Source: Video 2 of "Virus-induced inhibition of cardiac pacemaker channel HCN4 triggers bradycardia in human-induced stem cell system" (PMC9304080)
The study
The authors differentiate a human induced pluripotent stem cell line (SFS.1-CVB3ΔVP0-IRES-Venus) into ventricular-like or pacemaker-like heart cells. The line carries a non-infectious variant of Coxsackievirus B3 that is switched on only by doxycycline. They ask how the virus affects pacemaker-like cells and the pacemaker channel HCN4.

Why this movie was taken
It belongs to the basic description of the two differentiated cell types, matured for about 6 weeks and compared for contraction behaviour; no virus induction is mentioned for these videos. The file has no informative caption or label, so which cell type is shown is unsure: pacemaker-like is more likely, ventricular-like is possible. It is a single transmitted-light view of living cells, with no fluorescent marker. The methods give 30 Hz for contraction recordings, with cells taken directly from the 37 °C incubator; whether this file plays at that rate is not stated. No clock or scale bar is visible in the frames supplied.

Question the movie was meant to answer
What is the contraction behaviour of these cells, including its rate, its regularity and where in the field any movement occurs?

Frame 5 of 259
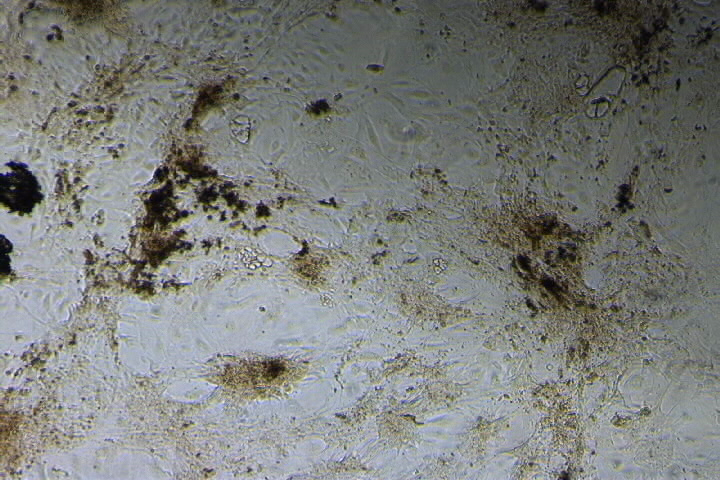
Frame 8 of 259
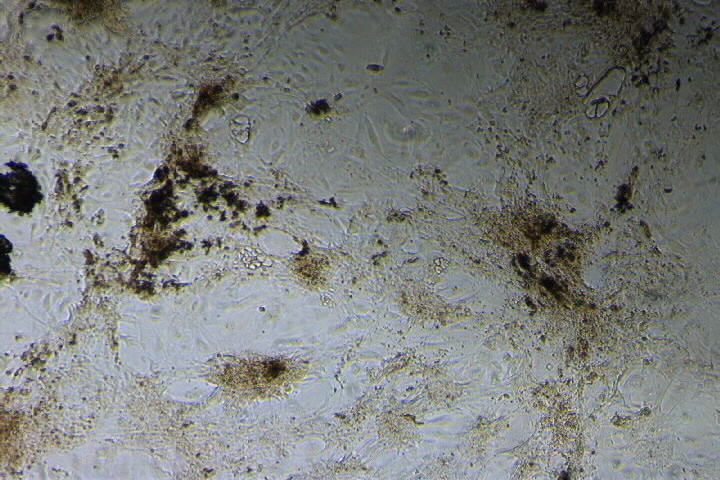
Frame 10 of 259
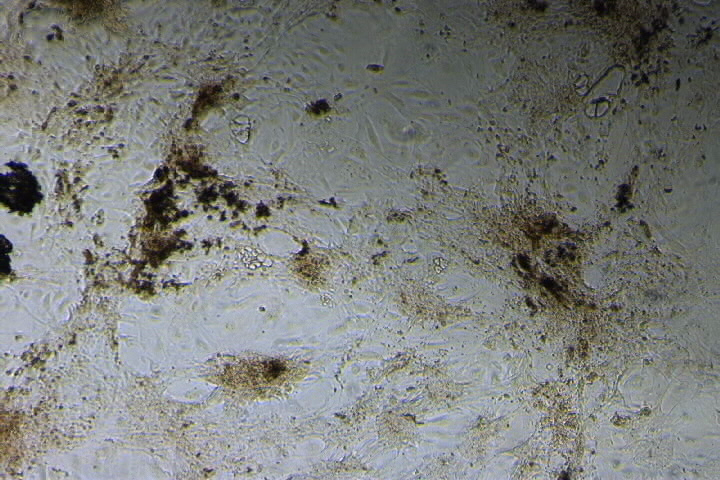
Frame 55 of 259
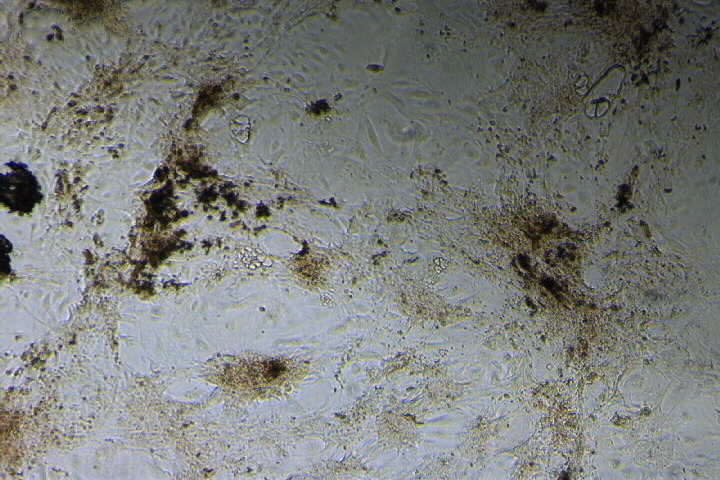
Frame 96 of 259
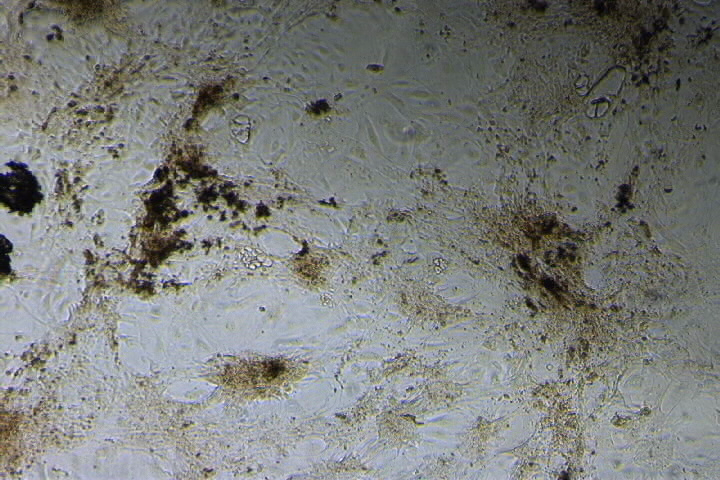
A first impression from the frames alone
The muscle patch between the early island and the late island contracts last, not in between. The frames place the granular patch roughly between the anchored cluster and the large cluster. The notes put the order as anchored cluster first, large cluster about one and a half frames later, and the patch slightly after that, in every beat. A wave crossing the sheet in a straight line should reach the patch before or with the large cluster. So excitation probably takes a detour, reaches the large cluster first and comes back to the patch, or the patch is thin and slow to develop visible shortening. A third option is that a stiff pull from the large cluster delays the patch's own visible convergence. The fixed order says the route or delay is structural, not random.

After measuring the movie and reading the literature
Thin muscle patch contracts alongside, not after, big cluster
In one dish of beating stem-cell-derived heart cells, a thin patch lying between two clumps shortens almost together with the larger clump in all 28 measured beats, after its leading edge and before its far side, so it is neither in between in time nor clearly last.

This movie shows clumps of beating human stem-cell-derived heart cells joined by thin tissue. The first reader thought the thin granular patch between an early island and a large cluster contracts last, and suspected that excitation reaches the large cluster and comes back. Excitation was not recorded, so any route is inference, and the evidence is one patch in one movie.

I measured local shortening rather than movement. The culture beats every 9.066 frames, with a still background. The oval island shortens first (2.88 frames), then a small anchored cluster (4.02), the left of the large cluster (4.51), the patch (4.67) and the right of the large cluster (4.97). In 28 of 28 beats the patch follows the left edge of the large cluster, by 0.18 frame, and precedes its right side, by 0.26. Against the cluster as a whole the difference is 0.04 ± 0.04 frame: later in 23 of 28 beats at half-rise but in only 13 of 28 at 20% rise. Synthetic movies with imposed delays show that lags below about 0.1 frame are not resolved, whereas 0.3 would have been found.

So the patch is later than its position predicts (lag 1.79 frames against 1.12 expected from distance), as the reader said, but it is level with the large cluster rather than last. Its bottom edge does tie for latest. Its displacement trails, which may be what the reader noticed.

The best reading is a parallel branch. The front enters the left of the large cluster and the top of the patch together (difference 0.00 ± 0.05) and crosses both. The fixed order favours tissue layout as the cause. I first proposed a visible bridge as the common entrance. The check weakened this: the full sequence held in only 17 of 28 beats at half-rise and 16 at 20% rise, and correcting for elastic pull made the bridge later than its targets. A return from the large cluster fits poorly because the patch's top is ahead of the cluster as a whole in every beat. Mechanical masking also lost ground: a uniform elastic-sheet correction moved the patch later, never earlier, though adding back 40% of the oval's strain did move it 0.25 frame earlier.

The paper uses these videos only for rate and regularity; Fig. 1e shows one trace per cell type and Fig. 3 has no activation map. Waves following branching tissue, and contraction order differing from excitation order, are already described. This is an ordinary further example.

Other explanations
1. Excitation reaches the large cluster first and returns to the patch (reader's first option). For: patch after left large 28/28 (+0.18), after whole large at t50 23/28. Against: top of patch level with left large (later 12/28) and ahead of whole large in 28/28; patch ahead of right large 28/28. A very short hop from the left edge is not excluded. About 12%.

2. Mechanical masking of an earlier excitation (reader's third option). For: neighbours do stretch as clusters shorten; tissue below the patch mirrors the large cluster (r -0.82; R2 0.99 with four parameters on a smooth cycle); adding back 40% of the oval strain moves patch t50 to 4.42. Against: adding back the large cluster's strain leaves it at 4.67. A new test inverted the strain map to active tension in a uniform elastic sheet on an adhesive base: patch t50 moved slightly LATER, 4.71 to 4.81, for coupling lengths from unlimited to 15 px, never towards the 3.9-4.0 expected from position. Uneven stiffness is not excluded. About 13%.

3. Slow force rise in a thin patch (reader's second option). Patch and large cluster rise alike, but no calcium data. About 10%.

4. Sampling, smoothing or noise: cannot make the fixed 28/28 orders, as imposed delays are recovered to about 0.1 frame.

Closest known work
Nearest: PMC7511828 (opened, passages read): hiPSC heart-cell sheets with motion vectors and electrodes. Same: regional contraction order from video, and contraction order need not follow electrical order; passive stretch suggested. Differs: dense sheet, electrical recording. What is left as new: only this island-and-patch example in sparse, probably pacemaker-like, culture.
PMC9299844 (opened, passages read): monolayers on rigid plastic show multiphasic local motion though action potentials are uniform; weaker cells are stretched. Differs: no island-to-island order.
PMC6438583 (opened, passages read): rat heart monolayers whose waves follow branching pathways with local delays. Differs: electrical mapping, many non-conducting cells.

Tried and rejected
Bridge as the proven route: dropped as a claim, 16-17/28 beats in full order and not robust to elastic correction. Planar wave: a plane through four areas predicts the patch at 3.90 against 4.67, but with one spare degree of freedom and residuals to 0.18. Early contraction just below the patch (t50 1.8-2.4), which would imply local block: probably passive mirror motion, but elastic correction moved it only to 2.37, so not settled. Shake and duplicate frames: none. A slow shadow at the left (about frames 70-180) is outside the measured areas. Other movie as timing control: too little strain.

